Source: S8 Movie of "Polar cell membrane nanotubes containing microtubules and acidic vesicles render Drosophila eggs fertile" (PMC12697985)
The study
The authors dissect Drosophila egg chambers and film them live in culture, asking how the two polar cells, which sit at the centre of the border cell cluster, take part in late oogenesis in making the micropyle, the sperm entry channel of the eggshell. Polar cells are already known to send a thin process towards the oocyte at this time.

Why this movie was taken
It is part of a test of the role of microtubules. A stage 12 egg chamber is cultured in medium with 132 µM nocodazole, a drug that depolymerises microtubules. Companion movies use DMSO or 66 µM nocodazole. upd-Gal4 drives GFP (green) specifically in the polar cells; the caption says UAS-GFP, the main text membrane mCD8-GFP. The grey image is transmitted light (DIC). Single panel; the black corners contain no image. Frames about 2 min apart, about 2 h in total. Scale bar 20 µm. No clock is printed.

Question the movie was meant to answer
What do the shape of the polar cells and any process they carry do over time in this drug?

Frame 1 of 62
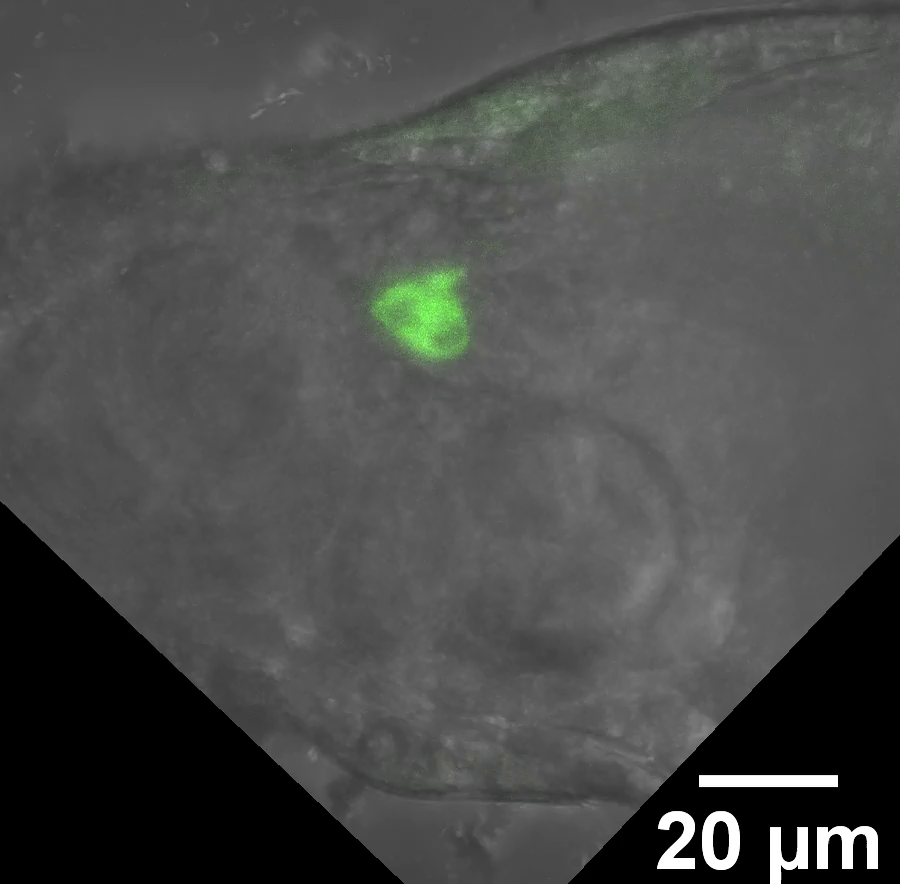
The two polar cells form a compact pair with only a short, blunt projection. They sit at the core of the border cell cluster, which at this late stage has already migrated to the anterior face of the oocyte. There, in normal development, the outer border cells help build the micropyle while the polar cells extend a thin process toward the oocyte, probably helping to shape or hold open the sperm channel.

Such a process plausibly relies on microtubules as a stiff core and as tracks for membrane delivery, with actin shaping the surface. Nocodazole binds tubulin and depletes dynamic microtubules first, while stabilised ones can resist, so the test is whether a process can grow or persist without them.

Upd-driven GFP marks only the polar cells, so the outer border cells around them are unlabelled. The pair spans about 14 µm, and two dimmer ovals, probably the nuclei, identify the two cells. The stub points away from the large rounded outline, probably a nurse cell nucleus, and presumably toward the oocyte. Faint signal about 5 µm beyond its tip could be a thin or out-of-focus continuation, so a longer process cannot be excluded. How long the drug has already acted is unknown, so this may not be an untreated shape.

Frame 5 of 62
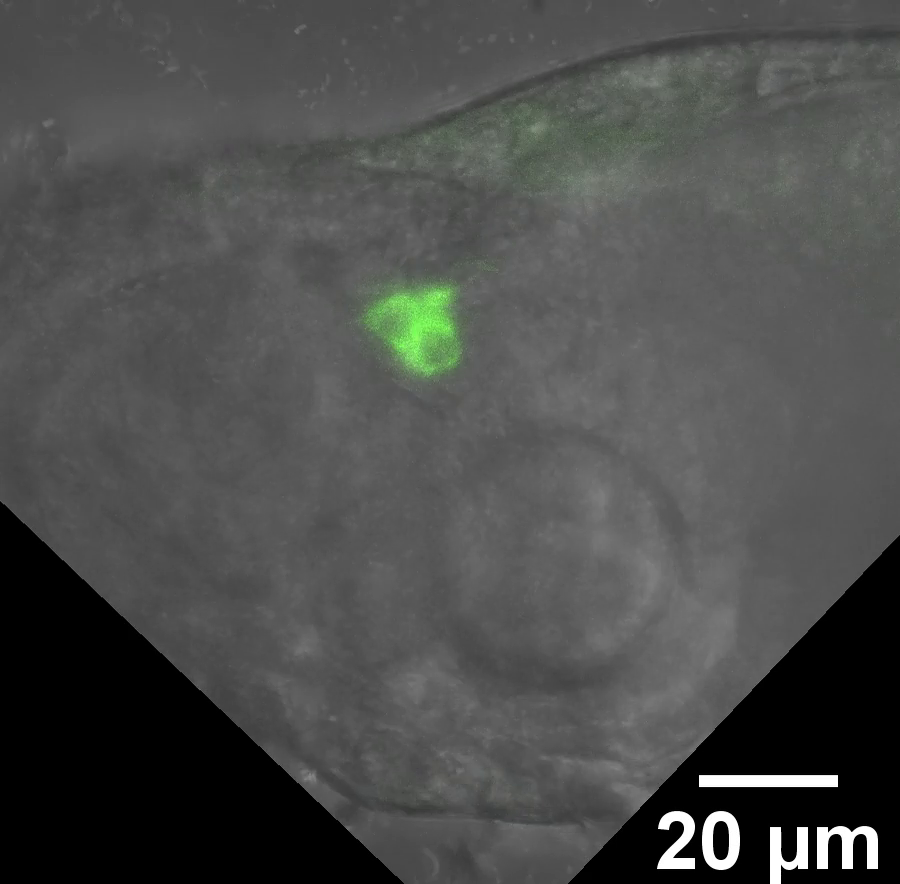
The polar cells hold their shape over these roughly 8 minutes: the pair stays compact and the blunt stub neither clearly lengthens nor collapses. If the drug has reached them, their actin cortex, adhesion to the surrounding border cells, or drug-resistant microtubules could be enough to hold this form for now.

The faint signal beyond the stub now deserves more weight as part of a polar cell process. It recurs in the same place relative to the pair, keeps pace as the tissue drifts, and now reads as a thin streak about 6 µm long, still separated from the stub by a dim gap. The likeliest reading is a fine process whose connecting stretch lies out of focus, though a detached fragment would look similar. The sharper streak is therefore not evidence of growth. The two nuclei also stand out better, but the nurse cell nucleus changes outline too, so a shift in focal plane explains this better than swelling.

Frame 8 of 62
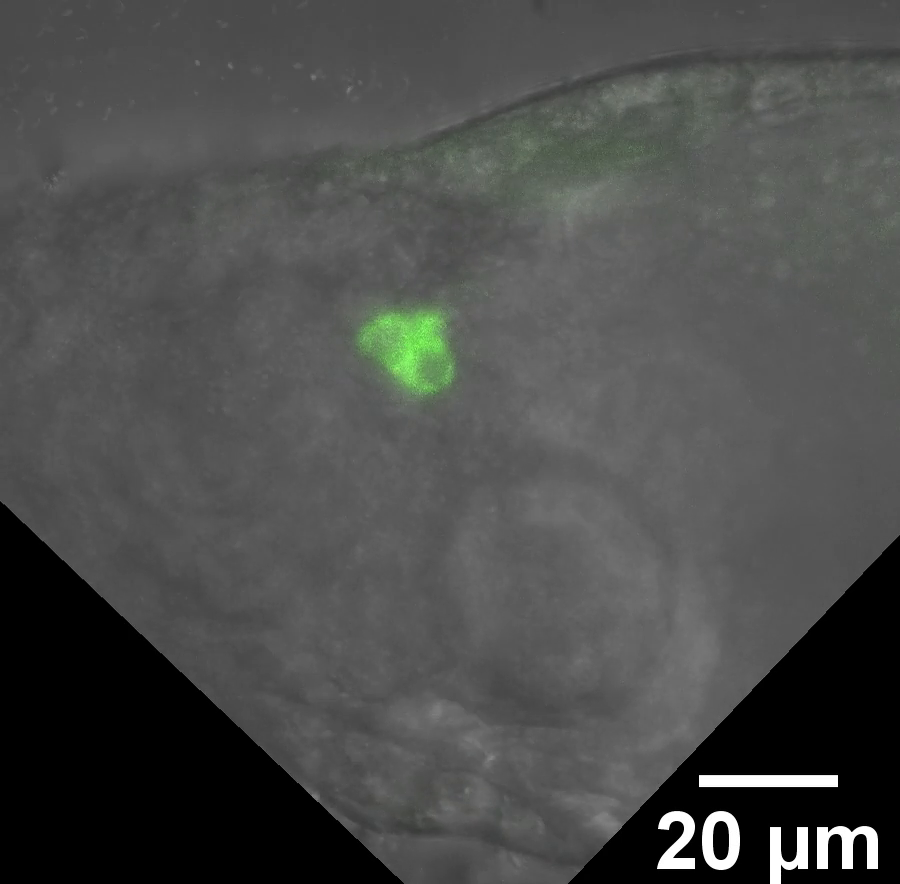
The polar cells still neither extend nor clearly withdraw a process over these roughly 6 minutes. The pair remains about 14 µm across with both nuclei recognisable, so the cell bodies keep their basic architecture. The stub is perhaps slightly blunter, but by no more than about a micrometre. This could be an early loss of support as microtubules depolymerise and cortical tension rounds the cell, but tilt or defocus could do the same.

The fine process beyond the stub has faded to a diffuse trace in the same place relative to its tip. It is probably leaving the focal plane rather than being resorbed, because the nurse cell nucleus changes outline and blurs as the whole egg chamber shifts. A real retraction should draw the signal back into the stub, and no such movement is visible. The persistent position still supports a process that was present before filming; whether it connects to the cell body remains unresolved.

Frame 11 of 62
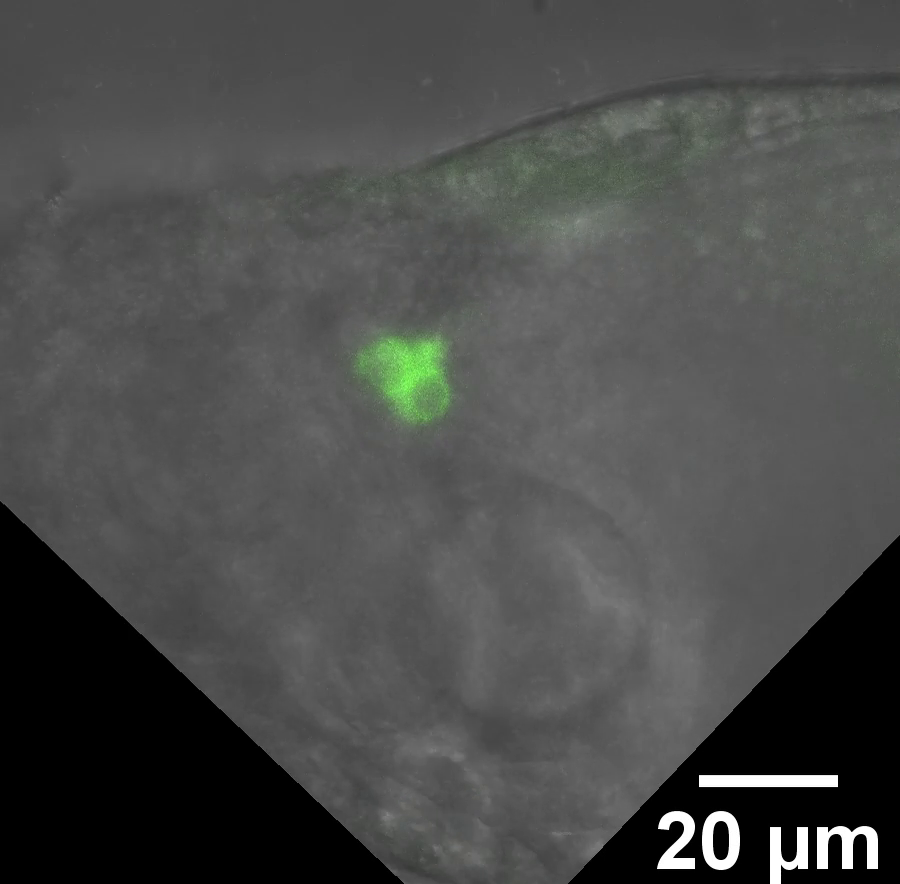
The polar cells keep their arrangement for another 6 minutes or so, with no measurable extension or retraction of the stub. The pair and the overlying follicle cells shift together by about 4 µm, so this is the egg chamber moving, not the polar cells migrating. The stub tip is still distinct, with the notch beside it at least as clear as before, so the slight blunting I noted earlier has not progressed and was probably tilt or focus. Whatever microtubules have been lost so far, actin, adhesion to the border cells or surviving stable microtubules could still hold this short form.

The fine process is barely detectable by now, and its trace fades in place rather than shortening toward the stub. Focus loss remains the simplest explanation, although thinning or breakup of the process would also dim it. The nurse cell nucleus looks more irregular and does not follow the pair exactly, which suggests a changed optical section or some nurse cell movement.

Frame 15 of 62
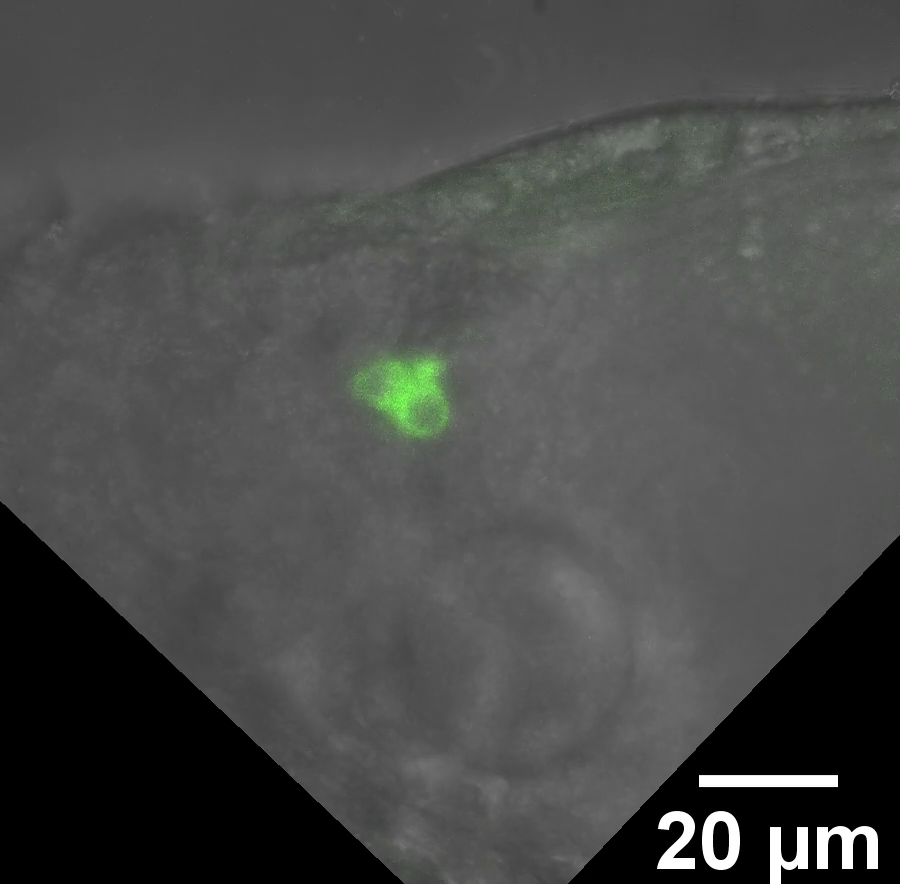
The polar cells still hold a short, blunt form over these roughly 8 minutes, with no sustained growth or withdrawal of the stub. The pair looks slightly flatter along the stub's direction, but by less than a micrometre, too little to separate from tilt. Both nuclei now stand out as dim ovals inside bright rims, most likely because the optical section crosses the cell bodies nearer their middle. The cells show no rounding up or breakup, so this dose of nocodazole has not visibly damaged the pair so far.

The faint trace beyond the stub remains in the same place relative to its tip, but it keeps dimming slightly and does not come back. Its fixed position fits a strand that is leaving the focal plane rather than being pulled in; slow thinning or breakup would also dim it in place, so the cause stays open.

The nurse cell nucleus shifts several micrometres farther than the polar cells and follicle cells, which move together by about 3 µm. Nurse cell rearrangement could cause this, but its changing outline also fits a different optical section.

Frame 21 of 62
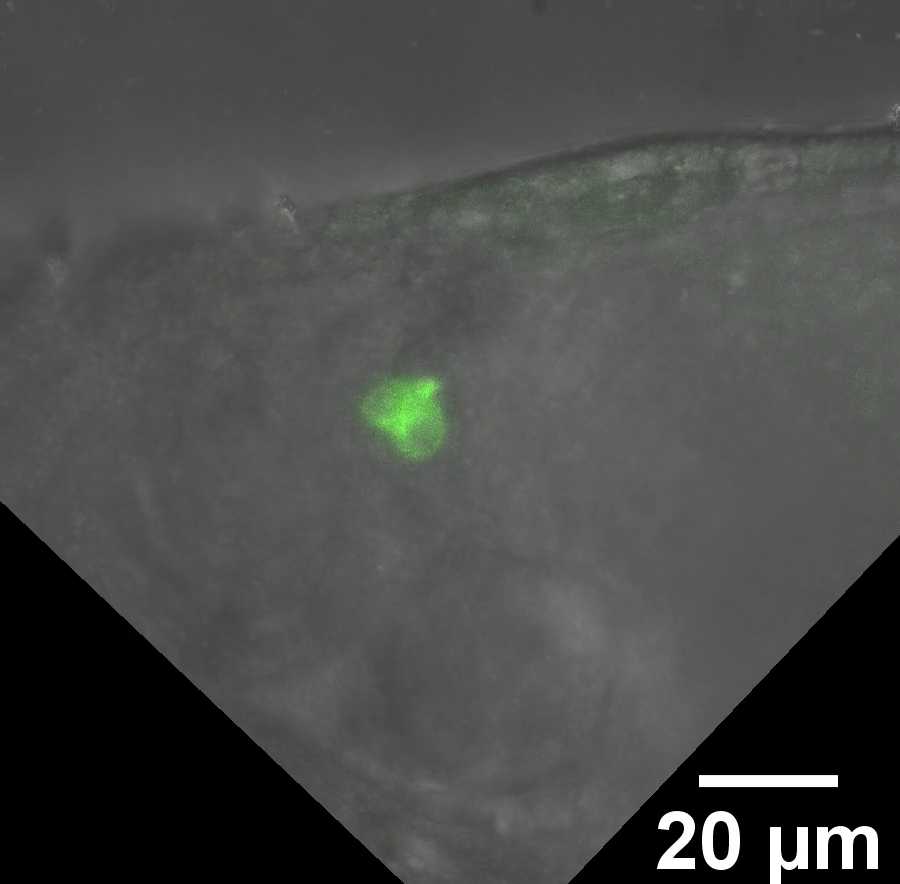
The polar cells may be starting to compact, but over these roughly 12 minutes they send out no new process. The pair narrows gradually from about 14 to 12 µm and the notch beside the stub becomes shallower, so the stub stands out less as a separate arm. Loss of microtubules could let actomyosin tension round the cells, as nocodazole does in other cells by releasing the Rho activator GEF-H1. A slight rotation or a changed optical section could produce the same outline, since the nuclei and the nurse cell nucleus also lose definition.

The stub does not disappear: its tip ends as a small bright point, in line with a brighter band where the two cells meet. If the reporter is mCD8-GFP, this probably marks folded or closely packed membrane at the shared, oocyte-facing end.

The trace of the fine process is no longer detectable. It never visibly shortens toward the stub, so focus loss and breakup both remain possible.

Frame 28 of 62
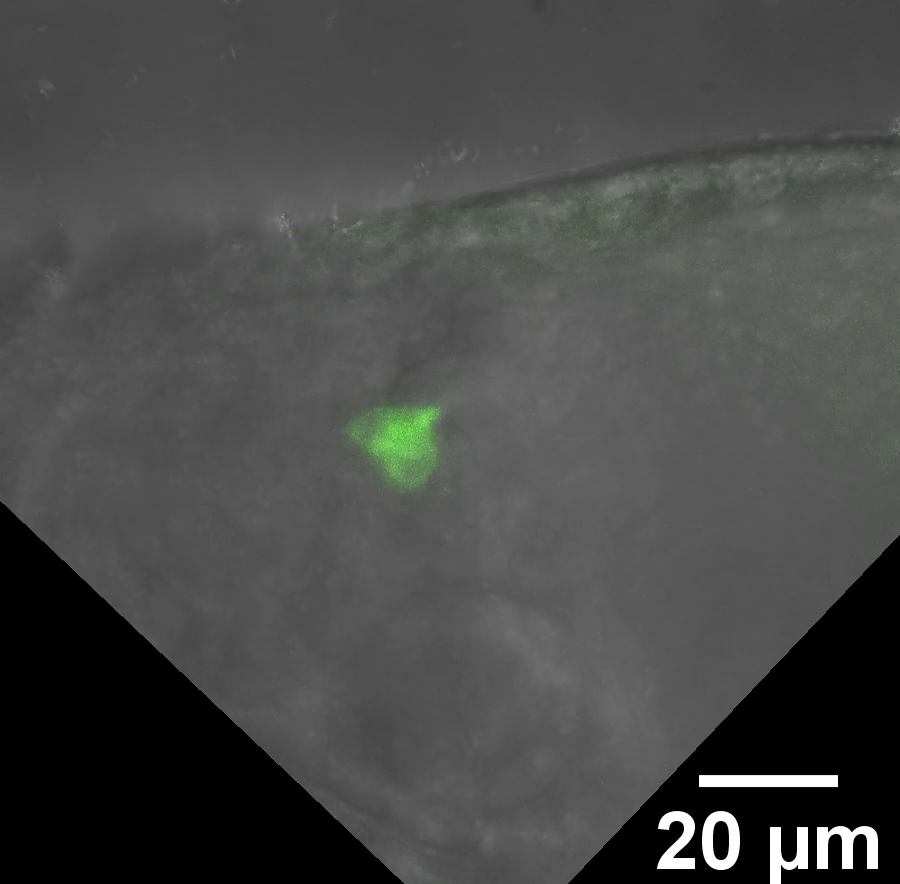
The polar cells have not gone on to round up. Over these roughly 14 minutes the pair stops narrowing and widens slightly, by just under 1 µm, so the compaction I suggested earlier was not the start of a steady collapse, although most of that narrowing remains. Tilt or focus could account for it. If nocodazole is raising cortical contractility, it is not enough to overcome adhesion to the border cells and the remaining cytoskeleton.

The cell farther from the stub becomes more tapered, with a short point facing away from the presumed oocyte side; the change is clear about halfway through and persists. Local tension at an attachment to neighbouring cells could draw it out, but rotation could also expose a previously hidden edge.

The stub narrows to a small bright point but gains less than about 1 µm, and no fine process reappears beyond it. The oocyte-facing end therefore stays polarised without clear outgrowth. The nurse cell nucleus and the polar cell nuclei blur at the end, so the optical section is still changing.

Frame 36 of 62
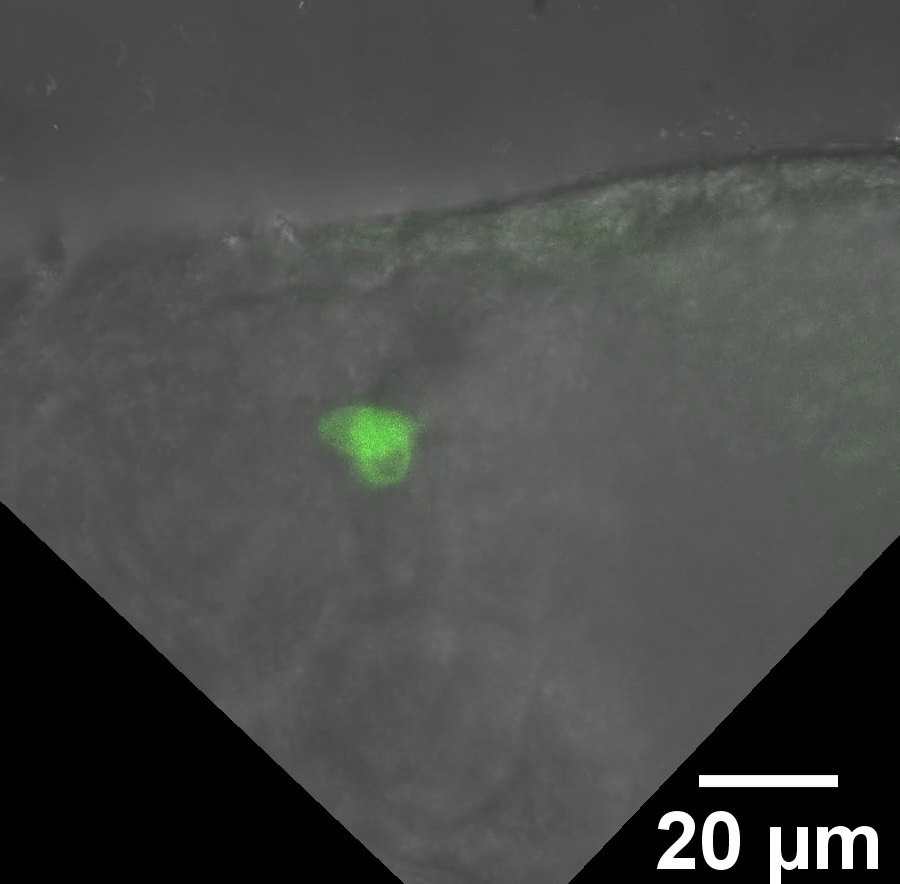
The polar cell bodies move away from their stub tip for the first 12 minutes of this interval, so the stub is drawn out slightly before its bright tip disappears. Over the whole interval of roughly 16 minutes the pair shifts about 4 µm while the follicle cells shift less than 2 µm, so about 3 µm of this is movement relative to the tissue, away from the presumed oocyte side. Until the loss the tip lags, and the stub lengthens from about 1 to 2 µm and stretches the pair from about 13.5 to 15 µm. Adhesion of the tip to neighbouring cells or matrix while the bodies are pulled back would explain this without active outgrowth.

The bright tip is then lost within about 2 minutes, leaving only a faint spike near the same place. Loss of microtubule support or release of an attachment could let cortical tension draw membrane back. However, the nucleus of the cell nearer the nurse cell becomes clearer as a dim oval at the same time, so the optical section may have moved off the tip, and the surviving spike argues against complete retraction.

The other cell's point rounds off as well, so the tapering I reported earlier was reversible or depended on the section. Both cells remain intact, with no sign of general rounding or breakup.

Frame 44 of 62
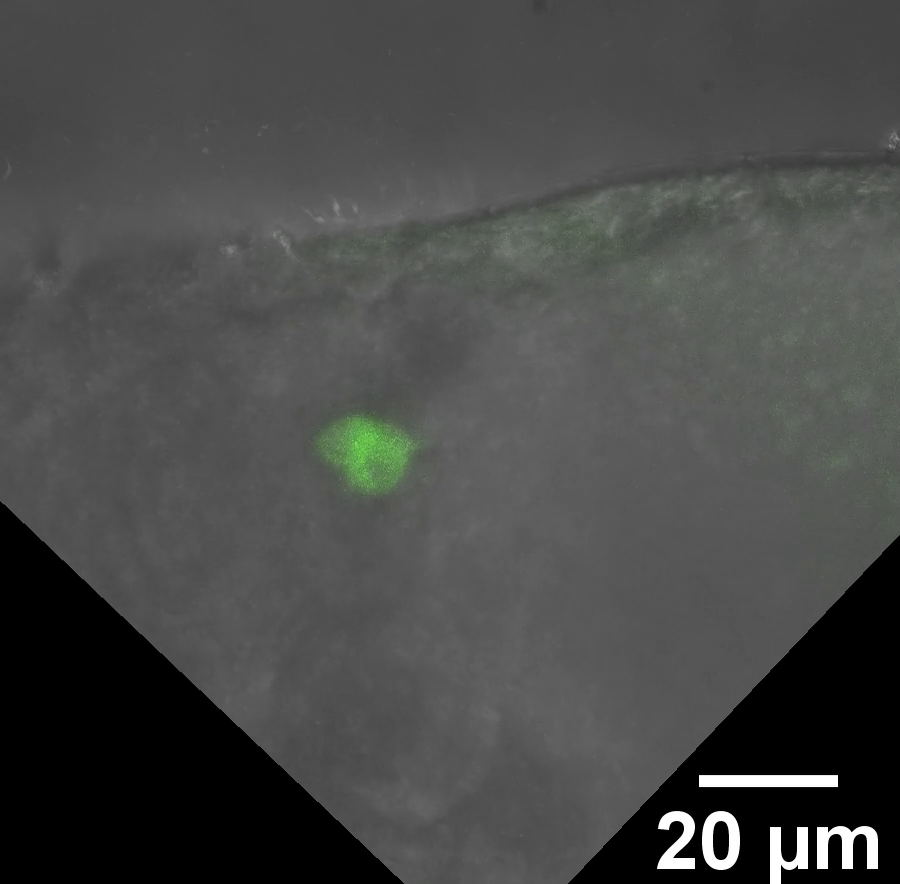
The polar cells keep a tiny point on the presumed oocyte side but build no process from it over these roughly 16 minutes. The faint spike sharpens about halfway through, reaching only 1 to 2 µm, then stays as a short, dim nub. Its return shows that the earlier loss of the bright tip was not a lasting retraction. Cortical actin or adhesion to the border cells could hold such a point, while extending it probably needs the microtubules that nocodazole removes; this movie alone cannot show that.

The cell bodies look somewhat rounder: the notch between them becomes shallower and the flat edge arches, though the pair still spans about 14 to 15 µm. Mild cortical tension could do this. However, the GFP also becomes dimmer and more even, the polar cell nucleus loses its crisp rim, and the nurse cell nucleus fades and shifts, so a changed optical section is at least as likely. Both cells remain intact, with no sign of breakup.

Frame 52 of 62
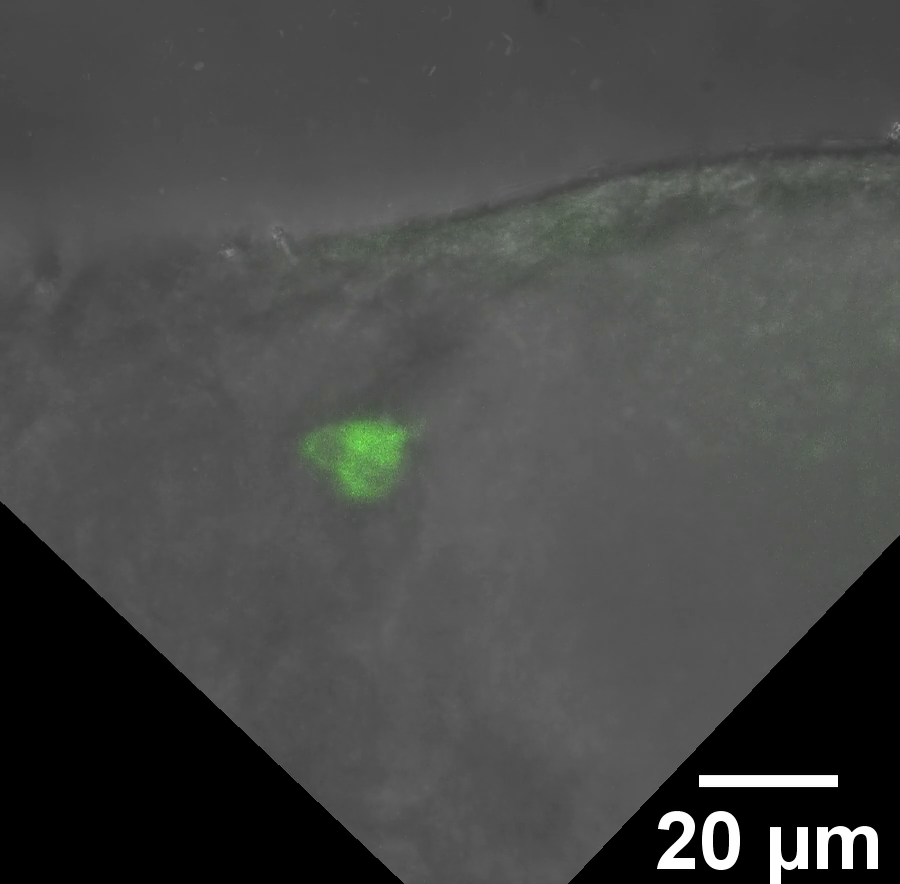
The polar cells reverse the slight rounding I described last time, but still build no long process over these roughly 16 minutes. The arched edge flattens gradually, mostly in the second half, and the cell farther from the stub tapers again around a dim oval, probably its nucleus. This argues against a progressive, tension-driven collapse.

The presumed oocyte-facing end becomes a sharper corner bearing a faint spike of about 2 to 3 µm, now angled more toward the overlying follicle cells. The pair with its spike lengthens by about 2 µm, to roughly 16 µm, but the gain lies at the opposite end: the tapering cell reaches about 2 µm farther from the oocyte side, while the spike's tip does not advance. The spike is therefore not growing out. A backward pull on the bodies against a held tip could produce this without many microtubules. So could a slight rotation or a new optical section, because the other polar cell's nucleus loses its clear outline as this one appears, and the nurse cell nucleus fades from view. Both cells remain intact.

